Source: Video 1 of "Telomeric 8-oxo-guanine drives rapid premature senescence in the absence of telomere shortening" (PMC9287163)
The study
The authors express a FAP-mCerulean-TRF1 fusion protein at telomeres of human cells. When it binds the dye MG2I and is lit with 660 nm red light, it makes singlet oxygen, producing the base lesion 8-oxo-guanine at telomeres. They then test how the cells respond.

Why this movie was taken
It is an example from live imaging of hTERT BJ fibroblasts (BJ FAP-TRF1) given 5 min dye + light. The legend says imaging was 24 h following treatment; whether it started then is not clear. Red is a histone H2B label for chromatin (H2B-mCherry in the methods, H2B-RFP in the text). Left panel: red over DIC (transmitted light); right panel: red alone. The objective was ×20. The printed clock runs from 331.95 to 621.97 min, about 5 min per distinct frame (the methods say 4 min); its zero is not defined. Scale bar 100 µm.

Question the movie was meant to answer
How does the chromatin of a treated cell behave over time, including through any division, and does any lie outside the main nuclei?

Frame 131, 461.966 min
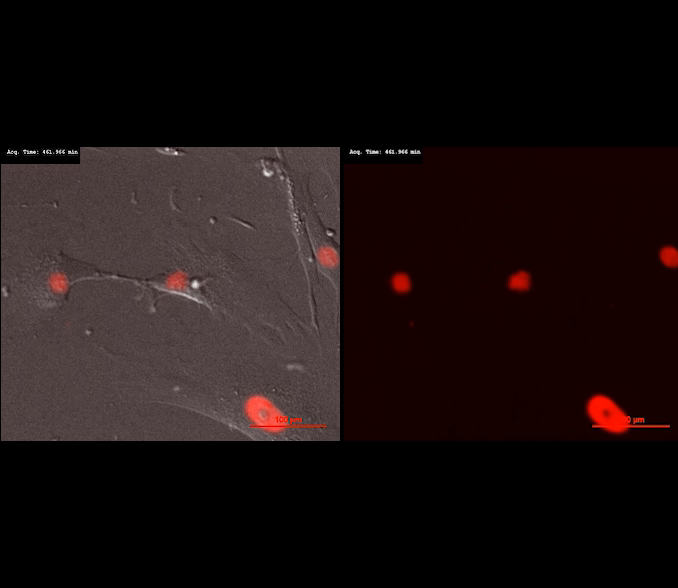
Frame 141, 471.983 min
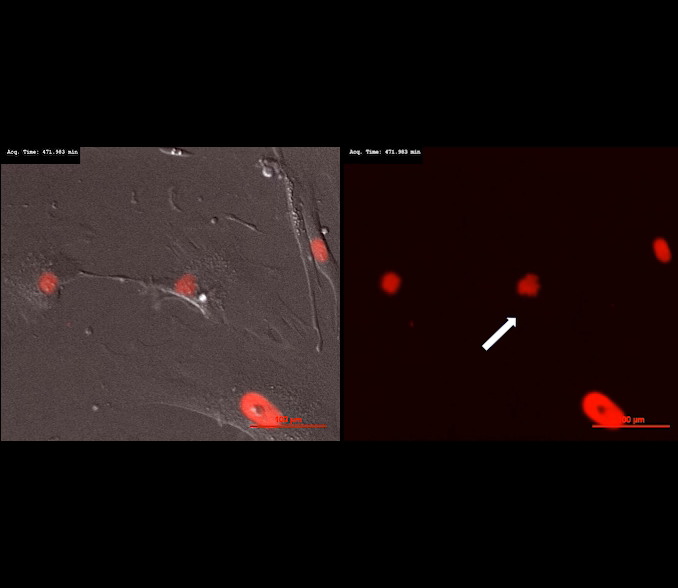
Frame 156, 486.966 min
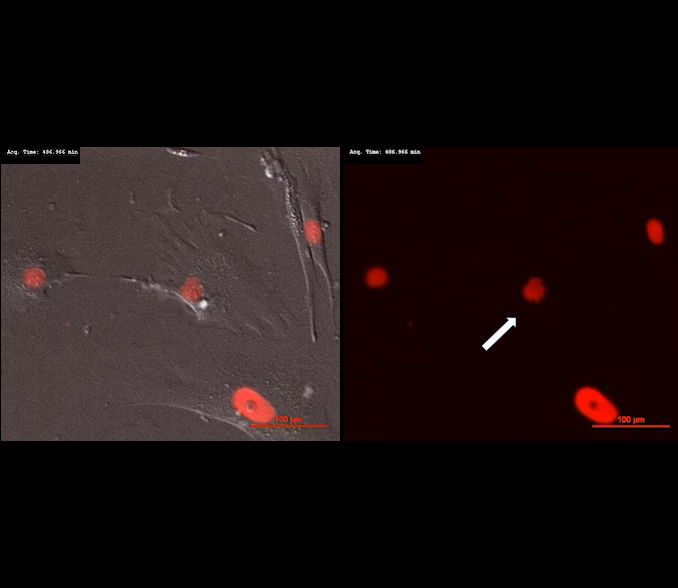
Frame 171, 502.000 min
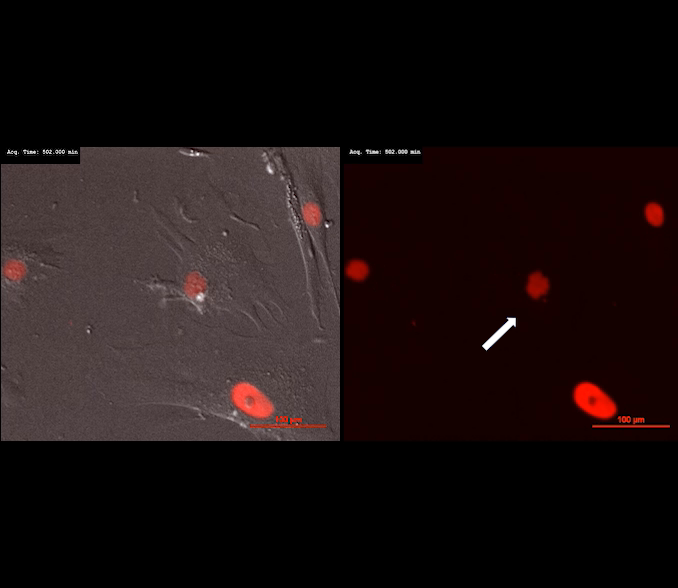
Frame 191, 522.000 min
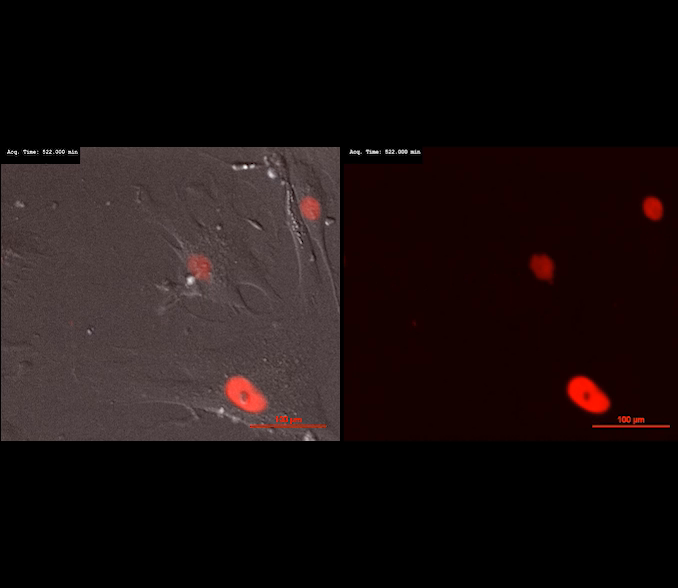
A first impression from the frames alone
Extra chromatin emerges in early G1 from an already formed nucleus, not as a visible mitotic laggard. Seen: no H2B body lies off either chromatin mass in anaphase or telophase (382-417 min). A small projection appears on the nuclear edge by 477 min, lengthens, has a faint tip standing off at 492, and looks like a separate speck at 502-507, about 110-125 min after anaphase. Established: micronuclei usually come from chromosomes or fragments left off the main mass at mitotic exit, while interphase budding is described mostly under replication stress. Inference: chromatin may be pushed or drawn out through a weak envelope site in G1. Alternatively, a fragment trapped against the mass since telophase may be revealed only as the nucleus flattens.

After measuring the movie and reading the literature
Nuclear bud appears two hours after cell division
In one treated human fibroblast that divided with no stray chromatin visible at low magnification, one of the two daughter nuclei put out a small chromatin bump about 80 minutes later that grew into a knob by about 105 minutes; the paper shows it as a micronucleus from that division, but whether it was already hidden against the nucleus cannot be settled.

What cannot be tested comes first. No movie shows an untreated cell, there is no envelope marker or z-stack, and only one other mitosis was filmed. All that follows is one nucleus of one division.

The cell's chromatin is two masses by 387 min. A search for small bodies just outside the irregular daughter finds none in 21 of 21 images from 387 to 487 min. A spot then stands out at 492 min and in 14 of 15 images to 562 min, but in only 3 of 12 afterwards as it merges with the edge. The sister shows none to 497 min, nor do both Video 2 daughters for about 90 min, which is shorter than the delay here.

Measuring the outline moves the start earlier: a 2.4-pixel bump appears at 467 min, about 80 min after separation, and leads at the same angle into the knob. So chromatin becomes visible outside the outline well after division. That timing holds.

Two things speak against the stronger claim that it was not there at mitosis. Artificial specks within about 2 pixels of the mass were often missed. The telophase mass also has a 1.5-pixel corner at 392 min on the later speck's side, with faint ridges at 432-462 min; no bump is seen between 397 and 427 min, so the link is neither shown nor excluded.

Nor is the speck shown to be separate. Signal between nucleus and tip never reaches background, and a knob is still attached at 622 min. A bright refractile body in DIC overlaps that edge at 497-512 min. It is dark in red when clear of the nucleus and the knob outlasts it, so it is not the signal. The bump precedes overlap by about 30 min, which weakens a mechanical role.

The paper prints this cell in Fig. 2i as 'a mitosis that produced a MN', with the speck enlarged at 492 min; Extended Data Fig. 3 has only fixed cells. Its Methods count a micronucleus arising after mitosis that lasts more than two frames, which does not separate a laggard from a G1 bud. One cell cannot show that the published totals are affected.

Delayed buds are known: 147 of 344 in hydroxyurea-treated HeLa, and fibroblast blebs typically within 12 h of mitosis. I put an early-G1 bud at 55%, a trapped fragment at 35%, artefact or debris at 10%. Cause, envelope weakness and any link to telomere damage are untested.

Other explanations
(1) Fragment or chromosome end held against the mass since telophase and revealed as the nucleus flattens: about 35%. For: detection poor within 2-3 px; 1.5 px corner at 392 min at 65 deg, the later speck's side, and ridges of about 1 px at 432-462 min. Against: no bump above about 1.2 px on that side at 397-427 min (7/7 images), so continuity is not shown. 
(2) Push or drag by the bright refractile body in DIC or by the retracting cell margin, as trigger of the bud (sub-case of the best explanation): about 10% overall. For: the body is close beside the nucleus at 467-492 min and overlaps its lower edge on the speck's side at 497-512 min; the cell margin runs under that edge. Against: the bump precedes overlap by about 30 min; one coincidence. 
(3) Lensing or autofluorescence from that body: about 5%. For: overlap at the time the tip is clearest. Against: red at the body is 22-29 in nearly every sampled image when clear of the nucleus; the knob persists at 522-562 min after the body has moved to the other side. 
(4) Fixed debris or compression: about 5%. Against: moves with the nucleus, persists, absent from sister. For: compression limits all shape measures to about 1 px.

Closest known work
Nearest: PMC2851613 (opened), HeLa H2B-GFP in low hydroxyurea: 147 of 344 buds (43%) arose long after apparently normal mitosis by protrusion of the interphase nucleus, 98 of 344 at the end of mitosis without a visible bridge; conversion of buds to micronuclei rare. Same: delayed bud after clean-looking division. Differs: cancer cells, hydroxyurea. 
PMC13761373 (opened; 2026, after the source): mouse fibroblasts, blebs typically within 12 h of mitosis, mostly G1, lasting hours or reabsorbed. 
PMC3206950 (opened): interphase budding through lamina breaks on a chromatin stalk, commonest in early S. 
PMC9287163 (source, opened): this cell, labelled mitotic MN. 
PMC7846272 (seen in search only): review of cytoplasmic chromatin fragments. 
Left as new: only that this particular published 'mitotic MN' example first appears as a bump about 80 min, and a knob about 105 min, after separation.

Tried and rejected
Fixed debris (moves with nucleus); autofluorescence of the DIC body (background when clear of nucleus); noise (sister and Video 2 negative); detector blindness (good at >=4 px, poor at 2 px); tracing the 392 min corner forward (gap at 397-427 min, so neither proved nor excluded). Dropped from my first draft: mechanical trigger at 15-20%, since the bump precedes overlap; and any suggestion that a rise in G1 budding is hidden in Fig. 2h. Scripts that failed and were redone: a check (redone 21), a check (redone 33). Not possible: sister beyond about 507 min, Video 2 beyond about 90 min after division, untreated cells.

